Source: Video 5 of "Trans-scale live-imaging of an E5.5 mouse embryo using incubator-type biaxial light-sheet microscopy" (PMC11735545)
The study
The authors build a light-sheet microscope inside an incubator, which images a living mouse embryo along two perpendicular axes. They test how illumination settings affect cells and embryos, and use the system to follow single cells for many hours.

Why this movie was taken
It is part of the tests of illumination conditions for long-term imaging. An R26-H2B-EGFP embryo, starting at embryonic day 5.5, is cultured in collagen gel at 37°C and 5% CO2 and imaged with 488-nm laser power about ten times higher than in the standard recordings. H2B-EGFP is expressed ubiquitously and labels the nuclei (chromatin), shown in grey. Each frame is a maximum intensity projection of a stack; the related figure gives 5-µm z-steps. Two views are shown side by side, probably the two imaging axes (vertical and horizontal) of the same embryo; they are not labelled, so which is which is unsure. Images were taken every 5 min for 20 h (240 frames). No clock or scale bar is visible in the frames checked.

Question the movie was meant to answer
How do the embryo's size, shape and cells behave over time under this illumination?

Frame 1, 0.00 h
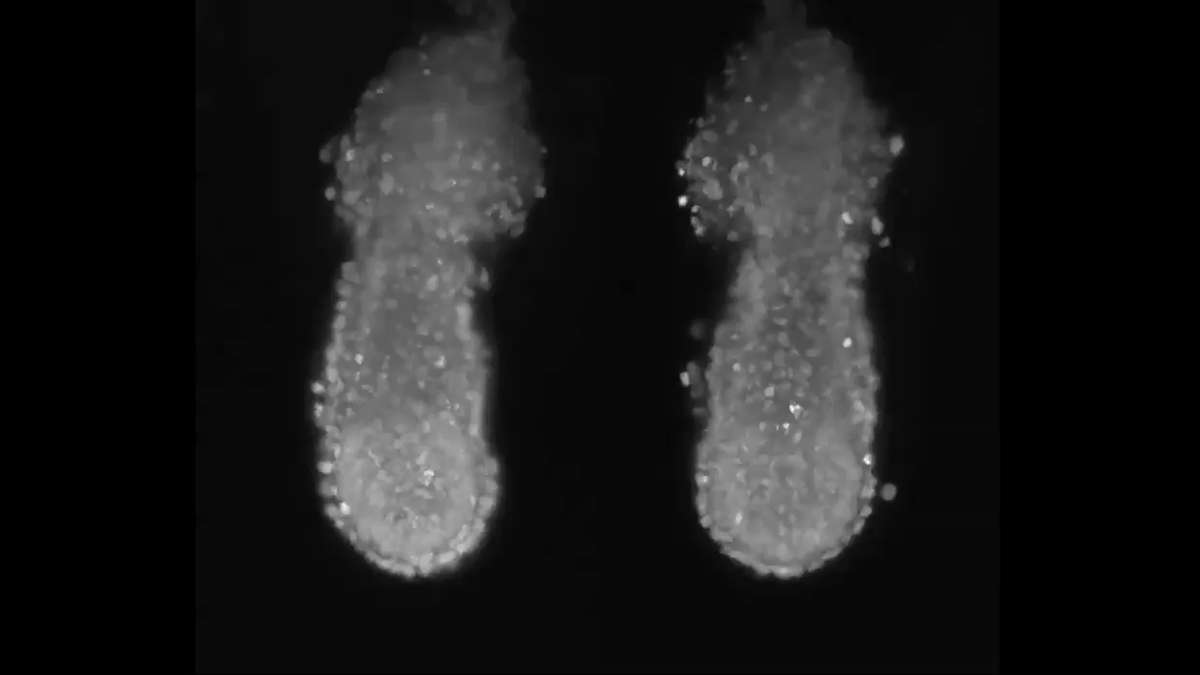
The embryo is an egg cylinder soon after implantation, with two inner epithelia wrapped in one outer layer. At the distal end the epiblast, the source of the fetus, forms a rounded cup of closely packed nuclei. The extraembryonic ectoderm continues above it, and beyond a waist sits the broader, looser ectoplacental cone, which would contribute to the placenta. Visceral endoderm covers the cylinder, seen as a single row of beaded nuclei around the distal rim; it feeds and patterns the epiblast. The projection hides the inside, but optical sections of the same embryo (Video 6) show that the epiblast already surrounds an open proamniotic cavity. In other work, epiblast cells at this stage divide rapidly while distal visceral endoderm cells migrate to one side, setting the anterior; this marker labels every nucleus, so it cannot identify those cells.

H2B-EGFP reports chromatin, so divisions, condensation and nuclear fragmentation can be followed. The experiment asks whether growth and tissue order survive roughly tenfold stronger 488-nm light, which could damage cells, probably through reactive oxygen species.

At the start the embryo is well organised, with a smooth distal contour and a continuous outer layer. A few compact bright nuclei could be mitotic or dying cells; at least one bright body lies free in the cavity, so some debris is probably already there. A few cells cling loosely outside, perhaps from dissection.

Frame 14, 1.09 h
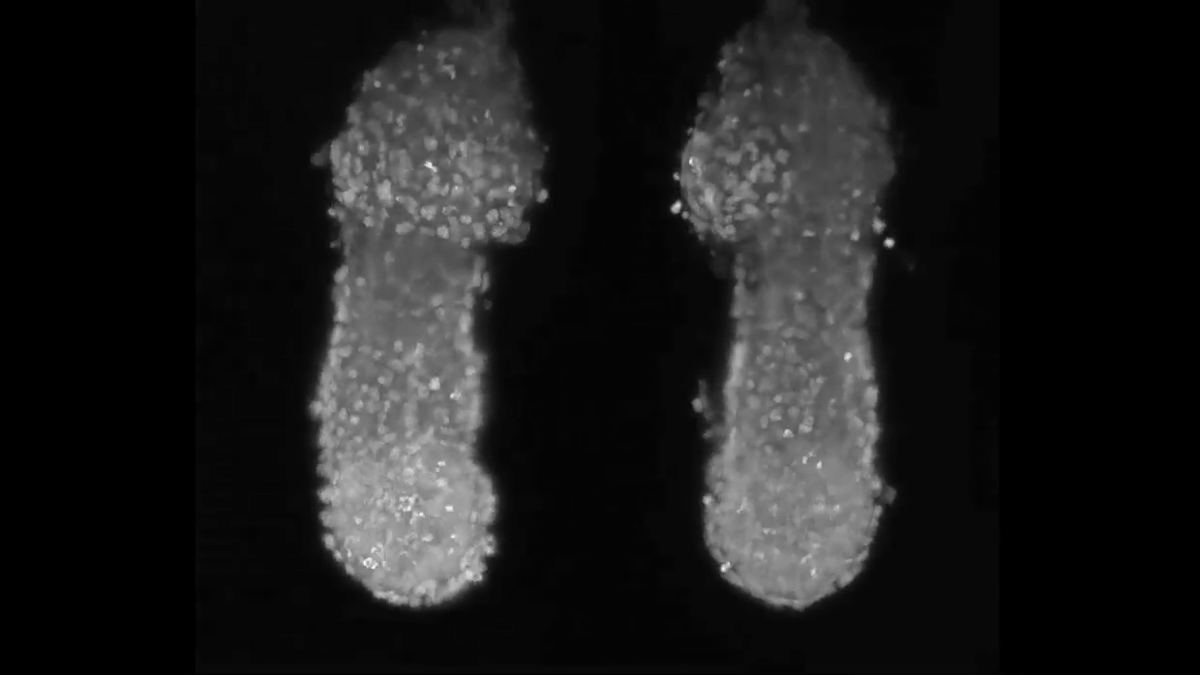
The epiblast is losing its cavity while the egg cylinder lengthens and its outer layer loses its smooth order. In optical sections of the same embryo (Video 6), the proamniotic cavity is a clear round lumen at 0.5 h, but epiblast cells and bright fragments have moved into it by 1 h, removing a third to a half of its open area. Clusters of small bright chromatin pieces appear over the distal cup by 0.9–1.1 h; the sections put many of them in or beside the lumen, which fits dying epiblast cells shed from its apical side better than paired mitotic plates.

In both views the distal tip advances away from the ectoplacental cone, extending the part below the waist by roughly a tenth with little widening. That is fast for growth alone: the embryo filmed at standard power (Video 3) gains about 0–4% in its first hour. Straightening and settling in the gel, or cell rearrangement as the cavity fills, are likelier.

From about 0.5 h, visceral endoderm nuclei along the distal rim stand out as rounded bumps, suggesting loosened contacts. Light stress is the probable cause. In other work, normal embryos at E5.0–5.5 often have no dying cells, and those they have are not concentrated at the cavity (PMC3991392).

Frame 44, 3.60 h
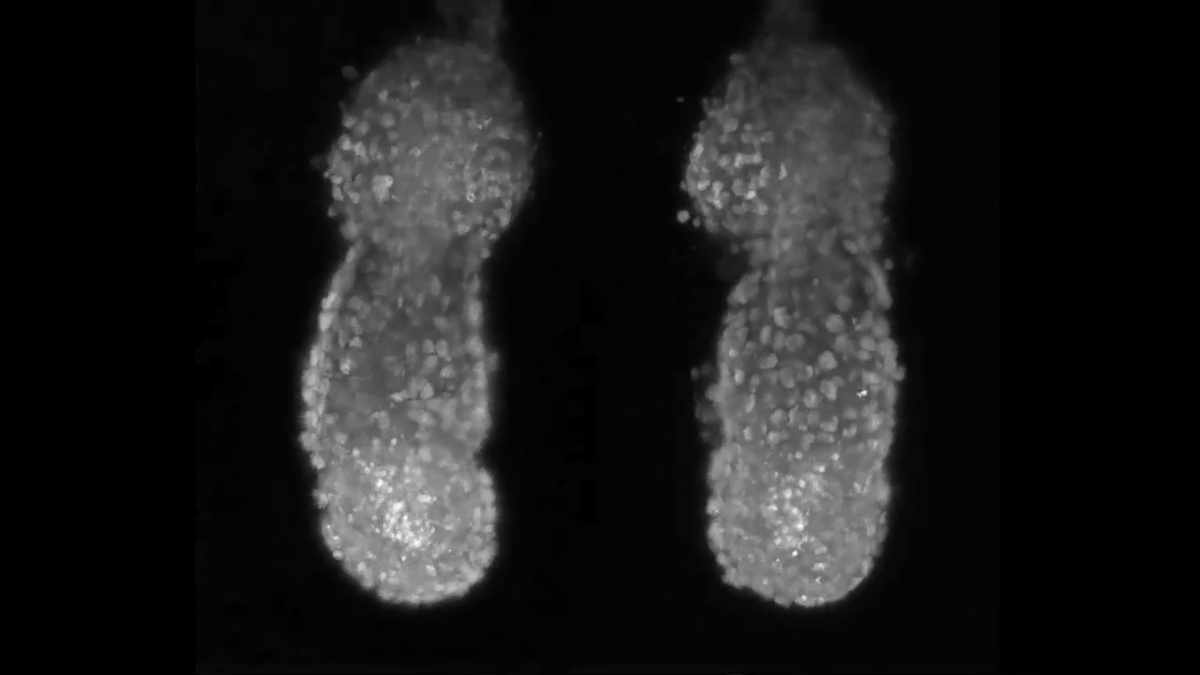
Cells are dying in numbers in the epiblast, whose cavity has disappeared, and the cylinder has begun to shorten. Bright chromatin pieces multiply from about 1.4 h, gather in the middle of the distal cup by 2.3 h and form a dense central cluster by 3.2 h. Sections of the same embryo (Video 6) show the lumen closed by about 2 h and packed with debris by 3 h, so dying cells are released into a cavity that was already open. The epiblast around it is disordered, without a clear columnar layer; some bright nuclei may be mitotic or arrested, but so many small pieces favour fragmentation.

The extraembryonic ectoderm is affected too: in the sections its ordered walls break up and dark spaces open beneath the endoderm. The region widens by about a tenth to a fifth, and its surface nuclei look larger and farther apart, probably because visceral endoderm is stretched over fluid-filled spaces.

The tip reaches its farthest point at 2 h, about 11% beyond the starting length, then draws back by roughly a quarter of that gain. A notch persists at the epiblast border. The outer endoderm still covers the cup, so the inner layers appear more vulnerable. The standard-power embryo (Videos 3 and 4) keeps an open cavity and shows no such cluster, which supports light damage, although only one embryo of each kind can be compared.

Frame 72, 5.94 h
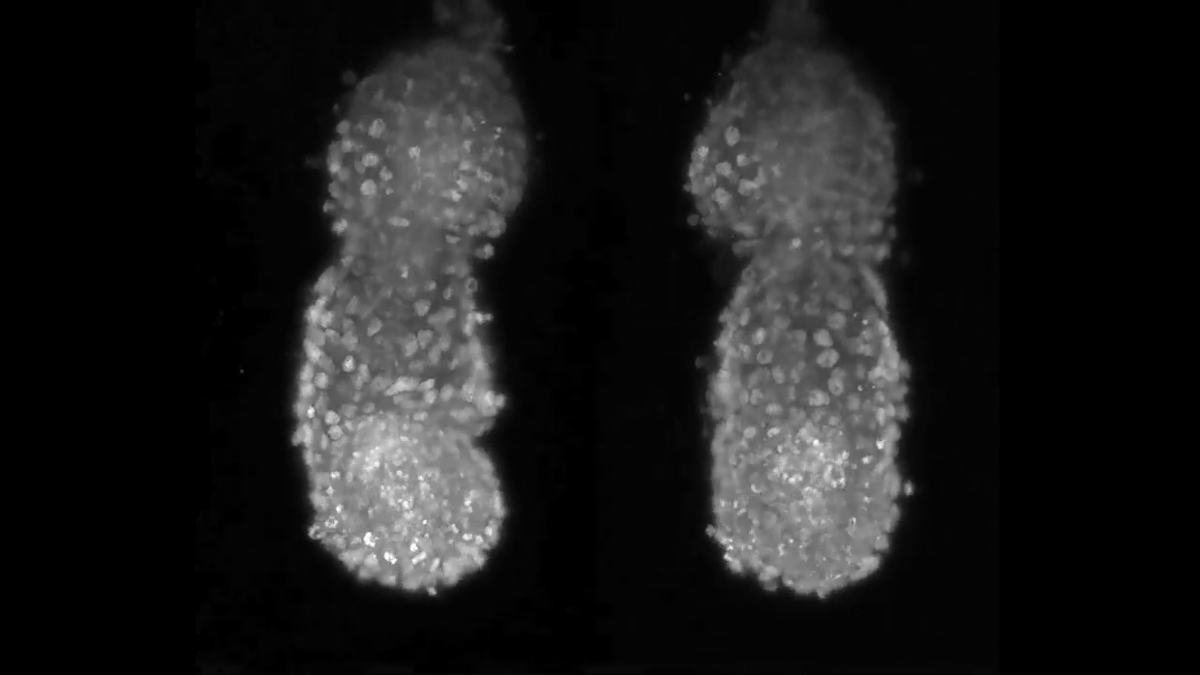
The distal visceral endoderm is entering mitosis while the epiblast's dead material moves toward the extraembryonic border. From about 4.8 h, bright condensed nuclei appear near the distal rim, larger than the fragments in the core, and sections (Video 6) place many in the outer layer. One near the tip stays a rosette or ring from about 5.0 to 5.7 h; by 5.9 h such figures have given way to short bars, some in closely spaced pairs. This fits prometaphase followed by division, probably slowed, better than endoderm death, although some protruding rim cells may be dying.

Within the epiblast, the compact debris cluster loosens and extends toward the extraembryonic border in both views, without becoming less abundant. The sections show it as a core in the former cavity, with living nuclei packed around and distal to it, so fragments are probably pushed proximally as these cells regroup.

The cylinder continues to shorten, giving back more than half of its early gain, as the notch at this border deepens on one side and elongated nuclei line up just above it. The wall is probably buckling there, from contraction or from lost support by the extraembryonic ectoderm. Bright clumps also protrude from the extraembryonic endoderm after 5.5 h, so its covering is becoming less regular.

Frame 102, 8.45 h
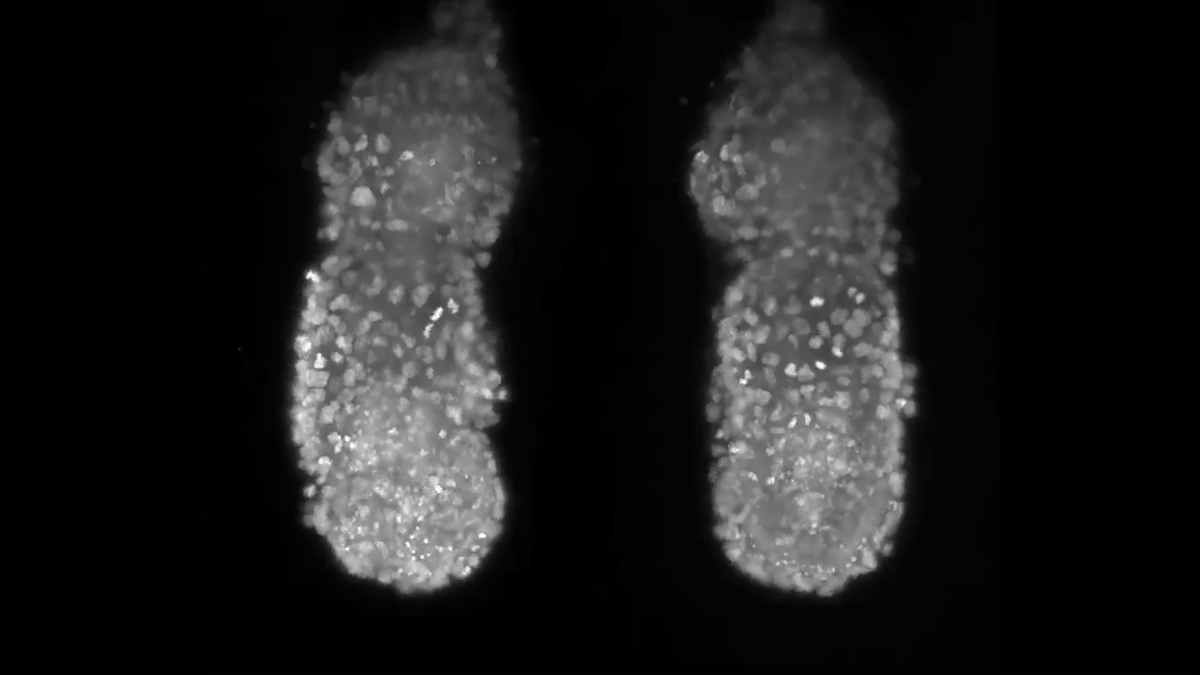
The visceral endoderm is dividing region by region, and the epiblast is rebuilding a layer beneath it. Compact chromatin around the distal cup fades after about 6.4 h, while similar figures appear along the flanks by 7.2 h and over the extraembryonic region through 8.45 h. Over the upper flank, three plates split into separated pairs between 8.2 and 8.45 h, which is anaphase; others hold as plates for about 20 min first. Their distal-to-proximal order suggests loosely coordinated cell cycles. In other work the embryonic visceral endoderm also divides in a coordinated burst around E5.5 (PMC6553843), so this need not be a response to damage, although recovery from a shared arrest is possible.

In sections of the same embryo (Video 6), epiblast nuclei line up again as a curved layer along the distal endoderm from about 6.5–7 h, with a paler space between them and the debris core. The survivors have probably regained polarity and are re-forming a lumen around the corpses. In the projection, fragments change place but do not clearly decline, so clearance is slow or new deaths replace what is removed.

The cylinder neither lengthens nor collapses. The notch persists but becomes shallower, and the elongated nuclei above it are no longer aligned, suggesting that local strain has eased. Rounded nuclei still roughen the endoderm's surface.

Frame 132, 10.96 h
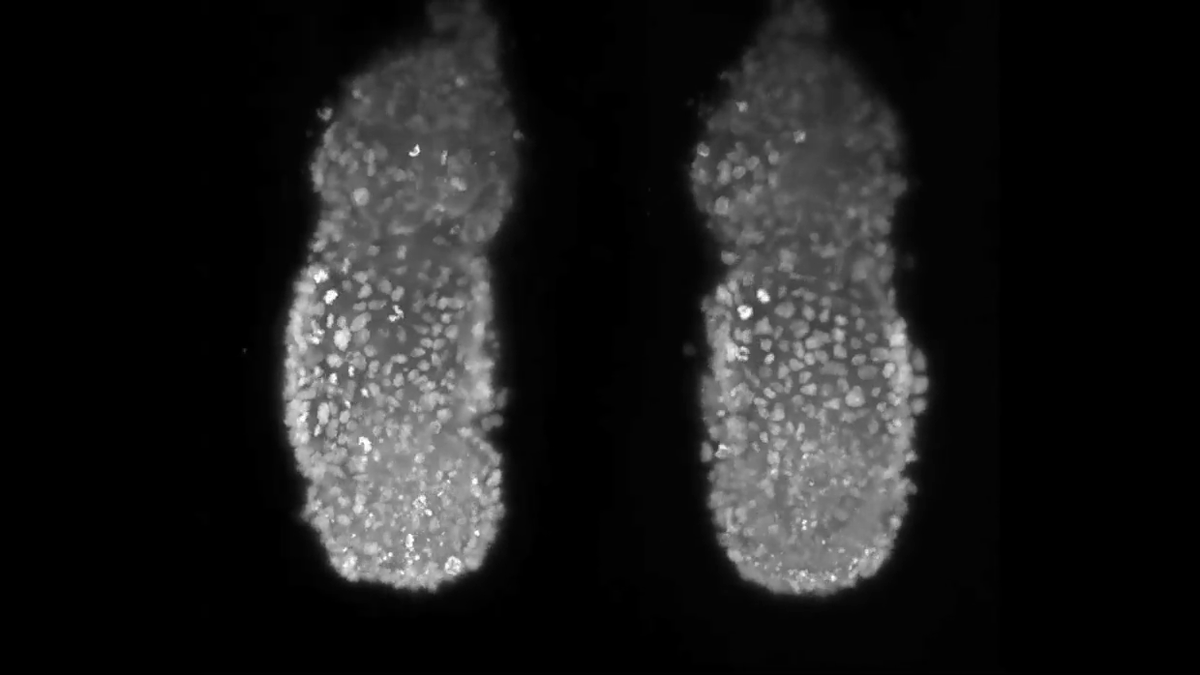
The visceral endoderm over the extraembryonic region is still dividing, and its sheet is filling with daughter nuclei. Condensed figures keep changing place and remain frequent on one side at 10.96 h, while the nuclei between them become smaller, more numerous and evenly spaced ovals, as expected of daughters re-entering interphase. Along the flanks, rounded bumps give way to a smoother, more continuous band, suggesting that many cells have flattened again, although some still protrude near the notch. One large, bright, lobed nucleus persists from about 9.7 h, too long for a normal mitosis; it may be arrested, polyploid or two overlapping nuclei.

The epiblast has regained a recognisable epithelium. Sections of the same embryo (Video 6) show a curved row of nuclei inside the endoderm by about 9–11 h, enclosing a debris core that is looser and dimmer than at 4 h. Bright clumps also recur toward the distal tip, and small fragments line the distal rim in one view, where the sections place some within or just under the endoderm; deaths probably continue, and endoderm may be taking up corpses.

The distal end becomes blunter without lengthening, so endoderm division widens the cylinder rather than extending it, probably because epiblast losses offset growth. The interior of the extraembryonic part no longer shows clear nuclear rows in section; its ectoderm may be partly lost, although scattering could hide it.

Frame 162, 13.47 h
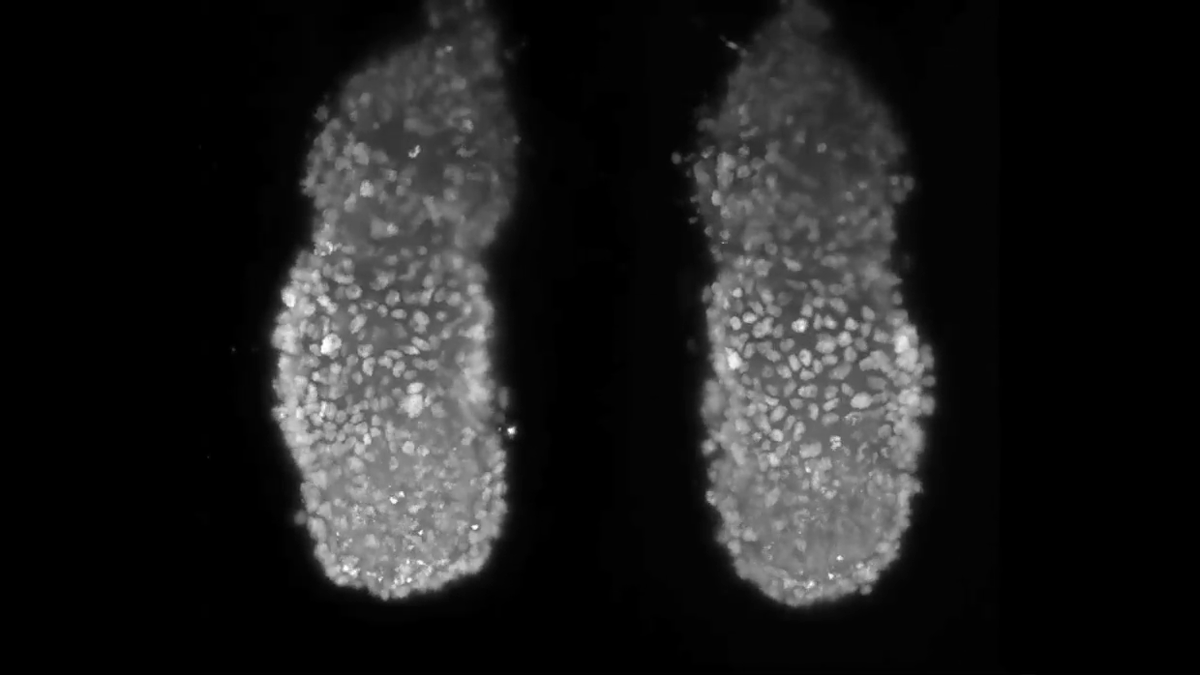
The visceral endoderm over the extraembryonic region has largely left its wave of division: condensed figures are still common at 11.4 h, become rare by 11.8 h, and mostly interphase ovals remain. Two large, lobed nuclei are exceptions. The one noted earlier persists throughout, and another near the epiblast border is present from about 12.2 h. They may be polyploid, paused in the cycle or overlapping.

The endoderm is also starting to part from the epiblast. From about 11.5–12 h a thin dark line runs beneath the single file of endoderm nuclei just below the notch, and sections of the same embryo (Video 6) show a narrow cleft along that flank of the re-formed epiblast cup. Fluid may be collecting where adhesion to the basement membrane is weak.

Flank nuclei bulge outward again. Beside the notch, a bright condensed body sits outside the embryo from 11.4 h, probably a dead endoderm cell being shed. Small fragments also collect beside the ectoplacental cone from about 12.6 h.

Debris in the epiblast becomes sparser in one view by 13.5 h. What remains near the tip forms an arc just inside the distal endoderm, and in the sections much of it lies between the epiblast and the endoderm, outside the lumen. Dying cells have probably been extruded basally there, or endoderm is retaining what it engulfed. The tip advances only slightly, so growth in length remains slow.

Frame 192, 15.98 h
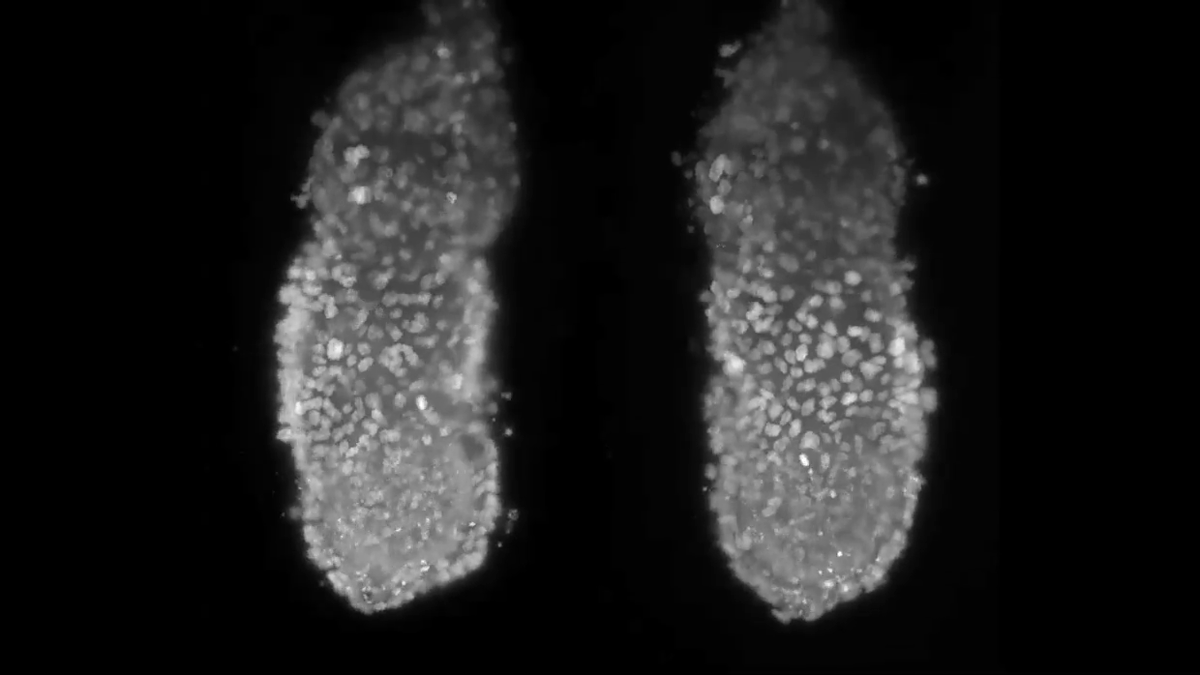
The visceral endoderm is pulling away from the epiblast along one flank. Just below the notch, the thin dark line under the file of endoderm nuclei widens by 14.7 h and becomes a rounded, nucleus-free pocket by 16 h. Sections of the same embryo (Video 6) show that this is the wide end of a long cleft between endoderm and the re-formed epiblast layer, separate from the central cavity. Fluid has probably collected where adhesion to the basement membrane failed.

The distal end changes from blunt to an asymmetric wedge in one view and a narrower tip in the other, advancing by about 4%. In section, bright fragments fill a space between epiblast and distal endoderm at exactly this point, so trapped debris is probably pushing the endoderm out; anterior patterning cannot be inferred. New fragments lie outside the distal flank from about 14 h, consistent with shedding.

Over the extraembryonic region most nuclei are in interphase, with scattered divisions. The lobed nucleus near the epiblast border condenses at 15.5 h, forms a broad plate by about 15.6 h and separates into two bright daughters at 15.9 h. It was therefore a cell paused before mitosis, perhaps with extra DNA, rather than a dying one, and it still divided into two. The other lobed nucleus persists.

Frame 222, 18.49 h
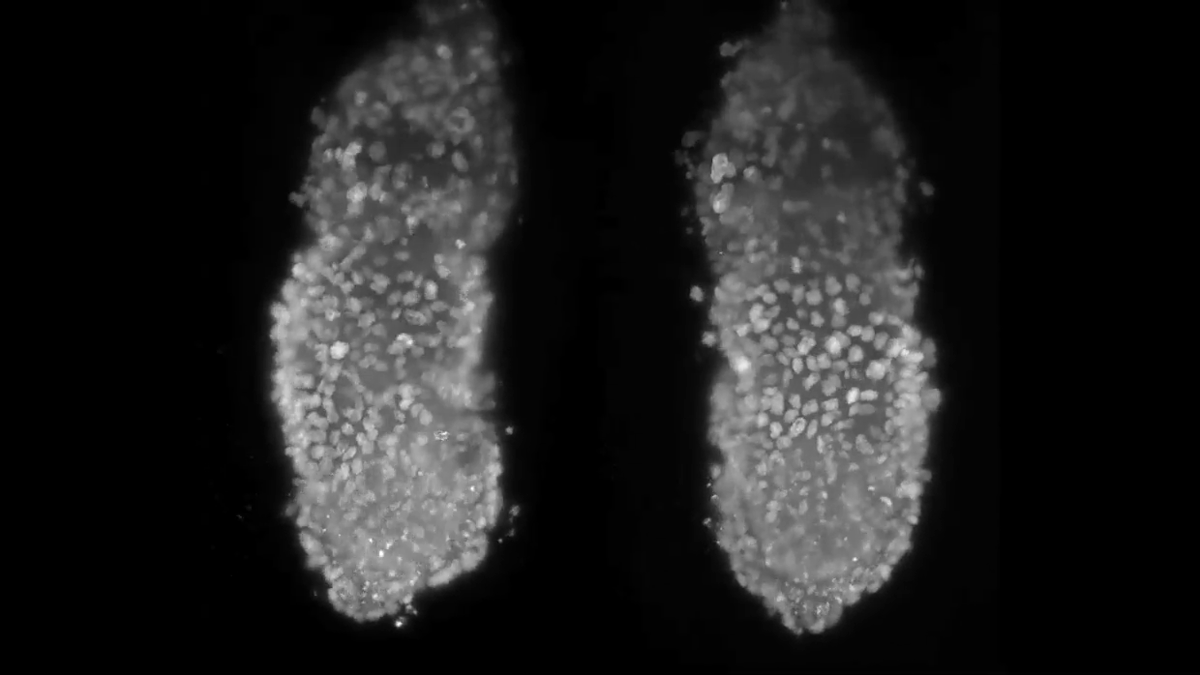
The distal endoderm is being pushed into a nub by debris beneath it, while cells are shed beside it. Rounded bodies emerge beside the tip at 16.4 h and condense into bright fragments that remain outside through 18.5 h. The tip advances about 4%, almost all before 17.1 h, and narrows into a small nub in both views, with an indentation beside the shed material in one. Sections of the same embryo (Video 6) show the nub as a pouch of endoderm filled with bright fragments, lying outside an epiblast layer that ends above it. Its advance is therefore probably not epiblast growth; debris pressure, with local cell loss at its edge, fits better.

Within the epiblast, fragments increase modestly at about 16.8–17.2 h in one view, so some deaths continue. The lateral pocket persists with fainter edges in projection, but in section the cleft deepens and follows much of that flank. The notch above it sharpens again into a narrow groove.

Over the extraembryonic region, visceral endoderm nuclei spread apart around rounded, nucleus-free patches near the epiblast border from about 17.2 h, probably through cell stretching or fluid-filled vacuoles. Transient rings and plates, including one on the flank at 16.4 h, suggest that some cells still divide. The large lobed nucleus remains, consistent with arrest or polyploidy.

